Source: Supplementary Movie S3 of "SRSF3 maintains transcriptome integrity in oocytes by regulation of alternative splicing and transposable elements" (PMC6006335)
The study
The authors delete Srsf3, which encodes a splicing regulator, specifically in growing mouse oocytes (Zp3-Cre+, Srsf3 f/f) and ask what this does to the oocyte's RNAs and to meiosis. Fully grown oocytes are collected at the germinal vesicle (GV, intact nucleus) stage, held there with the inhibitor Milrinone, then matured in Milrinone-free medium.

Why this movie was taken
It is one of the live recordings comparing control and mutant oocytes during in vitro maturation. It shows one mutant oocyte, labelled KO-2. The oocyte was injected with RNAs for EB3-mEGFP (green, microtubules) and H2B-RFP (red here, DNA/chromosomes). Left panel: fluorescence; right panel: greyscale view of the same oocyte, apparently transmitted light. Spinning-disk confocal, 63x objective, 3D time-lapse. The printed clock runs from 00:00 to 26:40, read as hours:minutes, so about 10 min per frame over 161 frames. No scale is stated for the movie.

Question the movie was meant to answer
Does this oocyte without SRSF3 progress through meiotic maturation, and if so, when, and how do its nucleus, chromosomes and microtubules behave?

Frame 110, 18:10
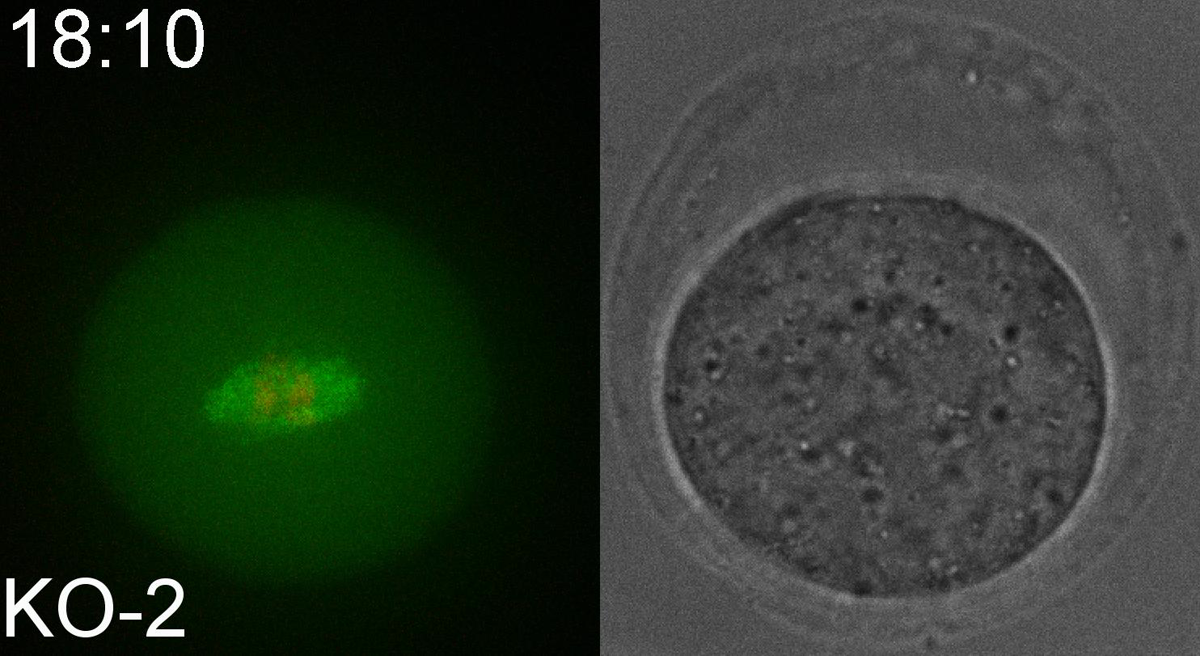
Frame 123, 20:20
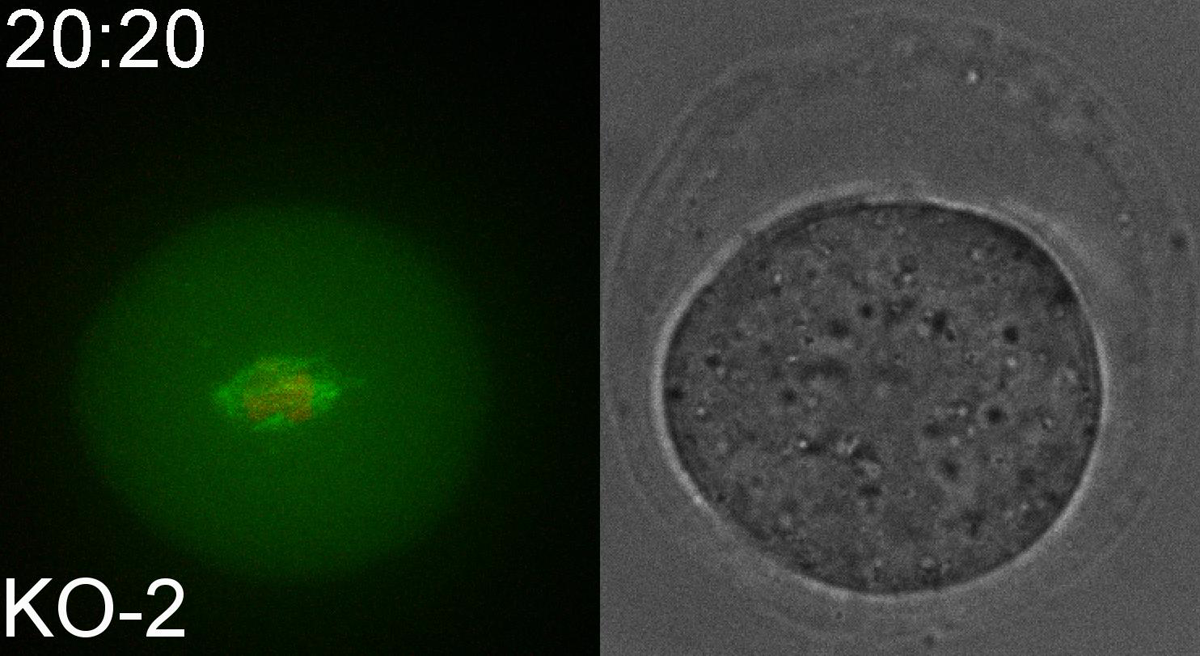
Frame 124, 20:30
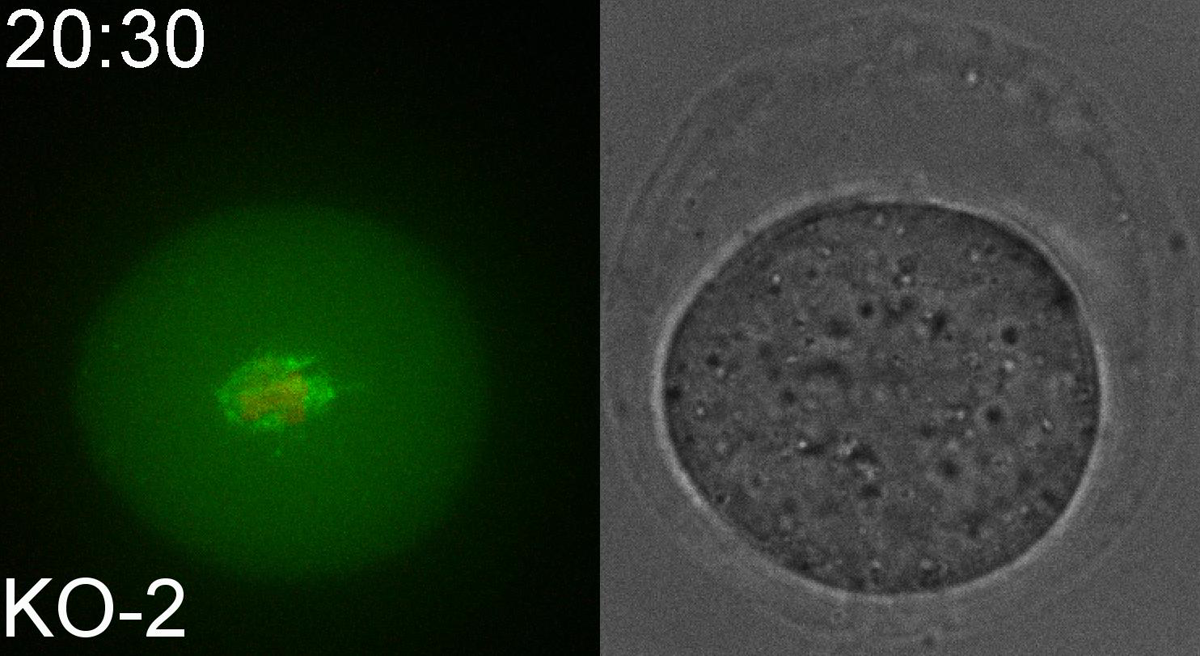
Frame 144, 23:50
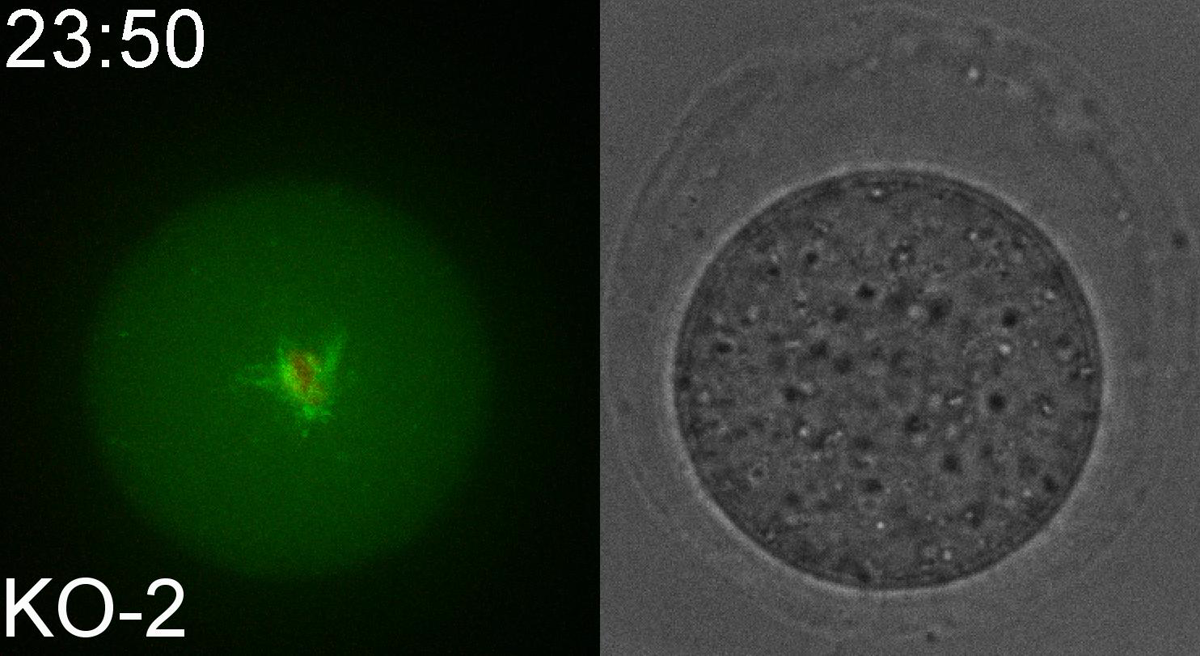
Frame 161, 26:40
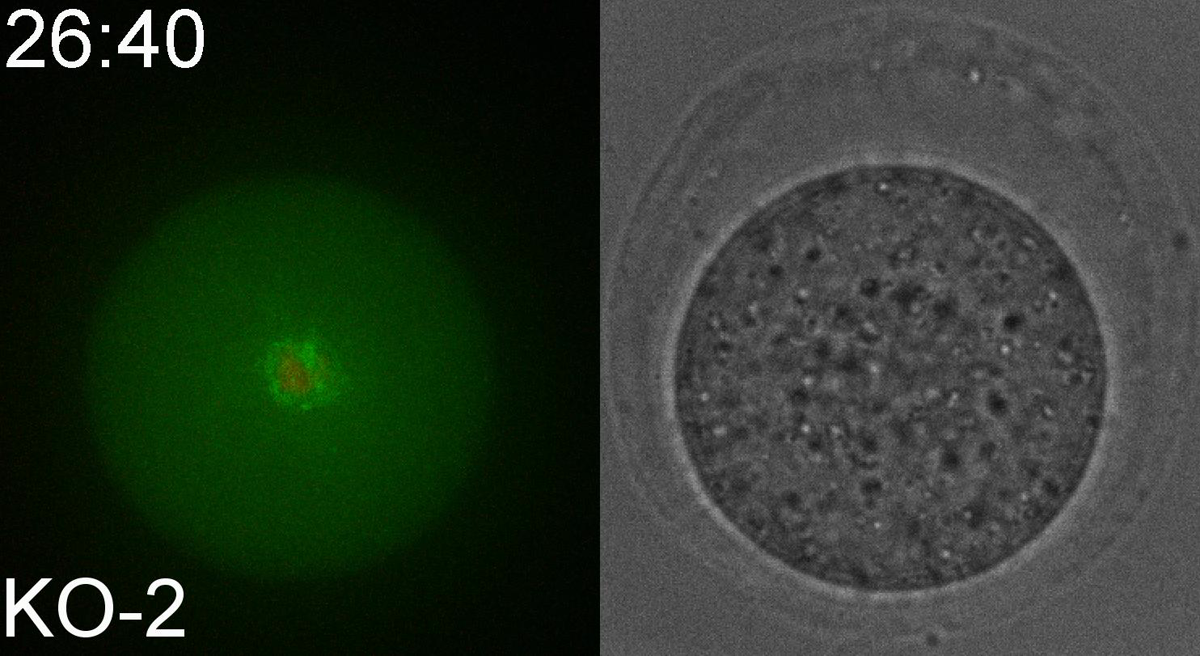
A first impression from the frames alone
Small EB3 spots appear in the cytoplasm as the spindle loses its poles. Seen: several discrete faint EB3 spots lie well outside the spindle between about 20:30 and 24:20, clearest at 22:50 to 23:50, and few or none remain by 25:50 to 26:40. They change place or visibility between sampled frames. The notes mention only one spot at 20:30. Known: mouse oocytes can hold cytoplasmic organizing centres that nucleate small asters outside the spindle. Inference: pole fragments could be shed into the cytoplasm, or dormant cytoplasmic centres could become active as the spindle stops competing for tubulin. Because image brightness steps up at 20:30, spots present earlier may only have become detectable then.

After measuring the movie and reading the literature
Fixed EB3 spots appear late in one oocyte
In one mouse egg cell lacking SRSF3, small spots of a microtubule-tip marker appear at about twenty fixed places in the cytoplasm as its division spindle fails, blink for hours and fade; they are not pieces shed outward from the spindle, but what they are and what switches them on is untested.

What cannot be tested comes first. There is one oocyte with a failing spindle, no organising-centre marker, no depth, and no control held in metaphase I as long. Identity, cause and dependence on SRSF3 are therefore open.

The observation holds. Outside the spindle, foci are almost absent through about 12 h of spindle growth and plateau, a few appear from about 18-19 h, and they peak near 11 per frame at 23-25 h before falling to 2. Dark spots of equal strength, the noise control, are essentially absent in those frames. The brightness step at 20:30 is an across-the-field rise of green only. Late spots planted in earlier frames are found at least 96% of the time, so the step does not explain the foci. Yet the sharpest jump, 3 to 9, does coincide with it, so exact onset is uncertain.

The first reader thought the spots might change place. They blink: 291 of 312 detections fall in repeatedly used sites, against a maximum of 103 in rotated data. Limiting the test to spots well away from the spindle gives 241 of 252 in 17 sites. None is seen travelling outward, which argues against shed pole fragments, although a few sites lie beside the spindle and fast shedding between frames would be missed.

The proposed idea that a shrinking spindle stops competing for tubulin is not supported. The spindle does lose over half its EB3 excess first, but the inverse relation disappears once slow trends are removed (rho -0.01), and the same is true in the control. The spots then fade while the spindle still shrinks. The control does have cytoplasmic foci while its spindle is small, but only 28 of 121 are at repeated sites, so they behave differently; some persist later beside a full spindle. The mutant with no nuclear breakdown has persistent EB3 objects and no spindle.

Activation of resident cytoplasmic organising centres remains the best guess, because such centres are known in mouse oocytes (PMC4319955; PMC3983223; PMC3777981). EB3 aggregates in an ageing cell come next; the foci show no association with brightfield granules and no extra red emission, but both tests are weak.

The paper reports spindles that 'eventually collapsed'. Fig. 1c shows this phenotype at 0 and 6 h only, and Figs 4, 6 and S1 do not show the event. What is left as new is a live time course in one cell. Staining for CEP192 or pericentrin and age-matched arrested controls would decide it.

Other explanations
1. EB3 aggregates, granules or reporter deposits in an ageing cell: about 0.3. For: fixed sites, late onset, shrunken cell, S2's persistent objects. Against: blinking and loss by 26 h; no association with brightfield granules at 163 detections (darkest local value -10.5 against -10.5 at rotated positions), though brightfield is one plane; red/green 0.23, same as control spots 0.22 and S2 0.21, so no extra red emission. The colour test is weak because of bleed-through and codec effects.
2. Change of cell state or dying-cell microtubule change, without MTOC activation: about 0.12. Fits onset and fading; not testable here.
3. Pole fragments shed outward: about 0.07. For: 2 of 22 sites arise within 20 px of the spindle edge and a few more within 40 px. Against: sites are fixed, and increases in distance from the spindle (up to about 43 px) follow spindle shrinkage while cortex distance changes by 10 px or less. Shedding faster than the 10 min frame interval is not excluded.
4. Imaging change at 20:30 as full cause: about 0.06. For: count jump coincides with the step. Against: planted spots recovered earlier; several spots before the step. A change of z-range cannot be excluded.

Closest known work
Nearest: PMC4319955 (opened at passages): control metaphase I mouse oocytes contain several cytoplasmic MTOCs not associated with the poles. Same: foci outside the spindle in mouse oocytes. Differs: MTOC markers were stained, spindles were intact, no timing of late appearance. Left as new: the live time course and fixed positions in one failing-spindle oocyte.
PMC3983223 (opened at passages) and PMC3777981 (opened at passages): cytoplasmic MTOCs, and microtubules growing at them after vitrification and warming. Differs: cryopreservation.
PMC6063951 (opened at passages): live Cep192 MTOCs tracked from cortex to centre around NEBD. Differs: early stage, moving, normal oocytes.
PMC5797964: opened by keyword, no match. PMC4501430, PMC5051731: abstracts only.
From memory, not found by search: work on a distinct cytoplasmic MTOC class in mouse oocytes; untested lead.

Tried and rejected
First detector: spindle exclusion too wide; replaced. Frame-shuffling of track length: uninformative for fixed sites; replaced by rotation null. One forced-measurement site contaminated by spindle; ignored. Red signal at spots as evidence of autofluorescence: rejected, same ratio in all movies. Spindle competition as the supported trigger: withdrawn after detrending. The control as a clean reciprocal case: withdrawn, since its early spots are mostly not fixed and 1.3-2.8 per frame persist later.

